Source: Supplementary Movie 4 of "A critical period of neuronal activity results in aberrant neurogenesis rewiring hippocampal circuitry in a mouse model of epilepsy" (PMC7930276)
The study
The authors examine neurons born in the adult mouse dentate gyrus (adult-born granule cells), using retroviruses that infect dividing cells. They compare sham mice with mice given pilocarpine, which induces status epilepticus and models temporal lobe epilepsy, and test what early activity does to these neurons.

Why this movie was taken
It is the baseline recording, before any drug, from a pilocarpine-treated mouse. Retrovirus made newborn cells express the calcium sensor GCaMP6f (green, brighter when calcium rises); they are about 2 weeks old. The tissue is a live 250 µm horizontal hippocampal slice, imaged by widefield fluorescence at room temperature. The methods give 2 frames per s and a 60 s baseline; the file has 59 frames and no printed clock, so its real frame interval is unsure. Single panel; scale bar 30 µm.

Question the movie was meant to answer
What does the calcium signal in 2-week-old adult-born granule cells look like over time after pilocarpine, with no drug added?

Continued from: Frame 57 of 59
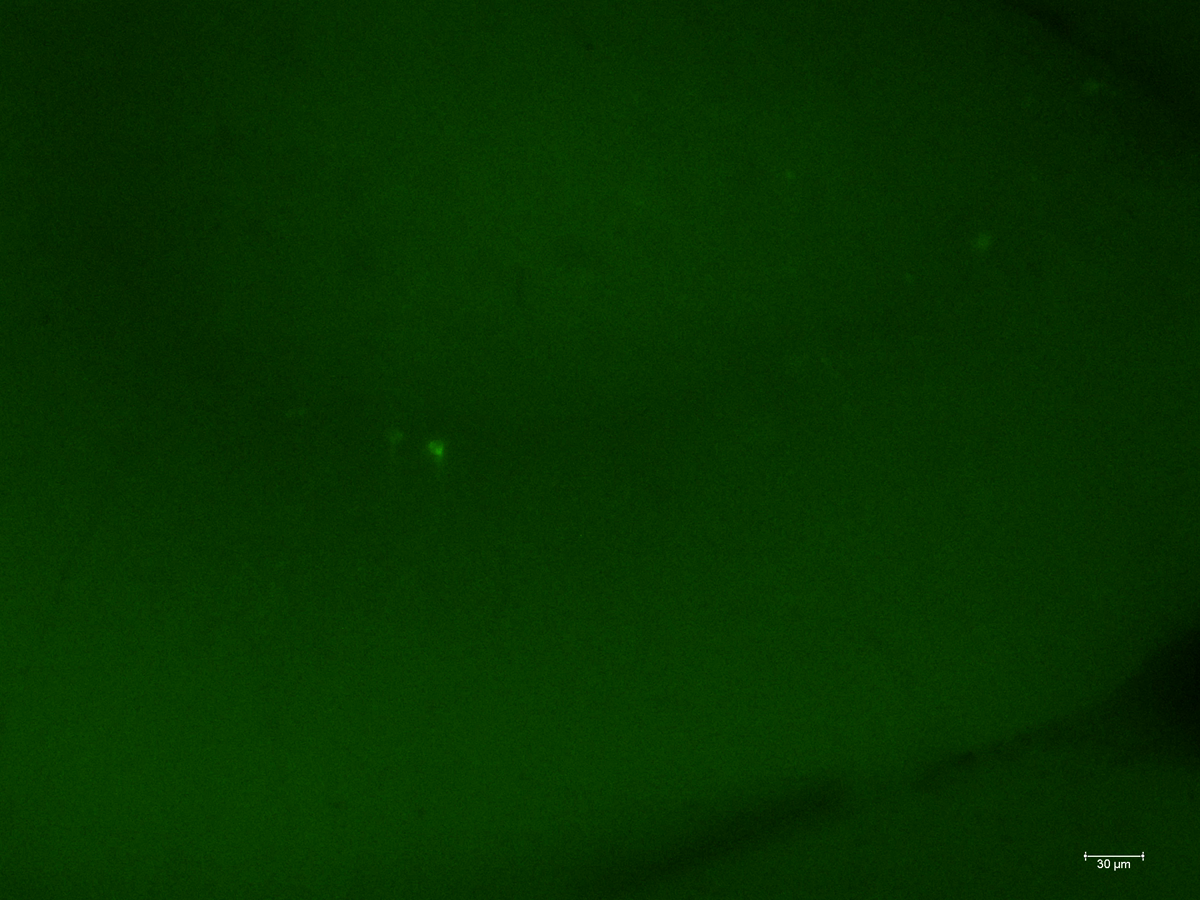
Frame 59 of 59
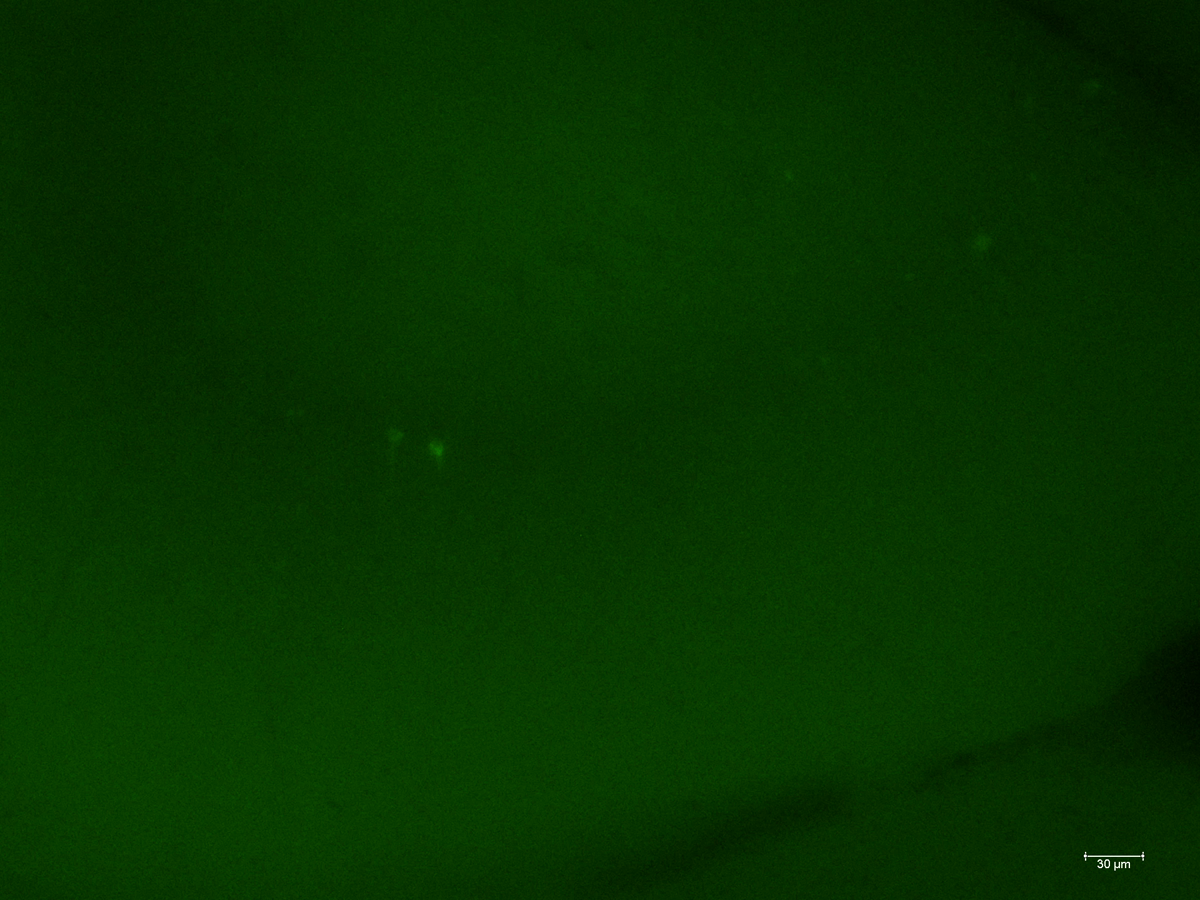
The young granule cell goes on lowering its calcium but does not reach rest before the recording ends. Its soma loses about another third of its remaining signal from frame 57 to 59, ending at about 40% of the plateau above rest, while its process has nearly reached background. The signal halves about every 3 frames, against about 1.3 after the first event. After a longer event this slower recovery probably reflects a larger calcium load, calcium returning from stores, or entry that tapers rather than stops. The neighbour and its process look slightly clearer at frame 59; a single last frame cannot tell a small new rise from noise.

Over the movie, one 2-week-old cell shows an initial decay, a quiet period and a second, prolonged event without added drug. Its labelled neighbour shows only a small, brief rise, as the active cell climbs to its plateau. The plateau itself is therefore cell-specific, but a common input at that moment remains possible and the trigger is unknown. One strongly active cell cannot give a typical event rate, and any effect of pilocarpine needs sham recordings.

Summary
Two-week-old adult-born granule cells turn depolarization into a calcium signal: voltage-gated channels admit calcium, GCaMP6f reports it, and pumps and exchangers clear it. In other work, such signals support survival and dendrite growth, and GABA can still depolarize these cells (PMC7568561). Here, one labelled cell begins in a transient already under way, peaks at frame 2, loses most of its signal by frame 4, and rests from about frame 9 to 22 (about 6.5 s at 2 frames per second, or 13 s if the file spans 60 s). Its soma and process brighten at frame 23, dip sharply at frame 26, climb from frame 28, level off near frame 37 and stay high to frame 55 (about 13.5 s or 27 s since frame 28), with a brief dip at frame 52. This probably needs continuing calcium entry or store release. The soma then falls to about 40% of the plateau by frame 59, more slowly than after the first event. A labelled neighbour about 20 µm away stays faint but rises by about a third at frame 28 and fades within about five frames. The plateau is therefore cell-specific, although its start may have involved an input reaching both cells.

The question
In this slice, calcium in one young granule cell is intermittent: a decaying event, a quiet period and a prolonged elevation with incomplete recovery, all without added drug. Its neighbour shows only a small, brief rise. Frames 1 and 17 show the fall to rest, 23 the second onset, 33 and 49 the high level, and 59 the partial decline. The movie answers the question partly. It shows clearly that one such cell can be active at baseline, but one strongly active cell gives no typical rate, and the first onset and final recovery are missing. The frame interval is unsure; five other movies of the paper also hold 57 to 61 frames, which makes 60 s per file, and so the longer durations, more plausible. It cannot show what pilocarpine changed.

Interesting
The second event far outlasts the visible part of the first. The cell may switch between brief firing and sustained depolarization. Supplementary Movies 5 and 6 show the same field: there the cell is silent in one and has two brief transients in the other, so a plateau is not its only response, though I do not know their conditions. I am confident of the plateau, not its cause. Simultaneous patch recording, then L-type channel block or store depletion, would separate spiking, channel entry and store release.

The process loses signal before the soma. At the dips in frames 26 and 52 and again from frame 56, it drops proportionally further, as expected if a thin dendrite clears calcium quickly when entry pauses. My confidence is moderate, because a sensor near its ceiling in the soma would exaggerate this. Faster imaging with a lower-affinity sensor would test it.

The two neighbours respond very differently, yet the quiet one rises just as the active one climbs to its plateau. They may share an input and differ in maturity, excitability or sensor level, or the coincidence may be chance. I am fairly confident of the small rise but unsure of its cause. A calcium-insensitive co-label, a brief potassium challenge to check responsiveness, and paired recordings with GABA or glutamate receptor blockers would help.

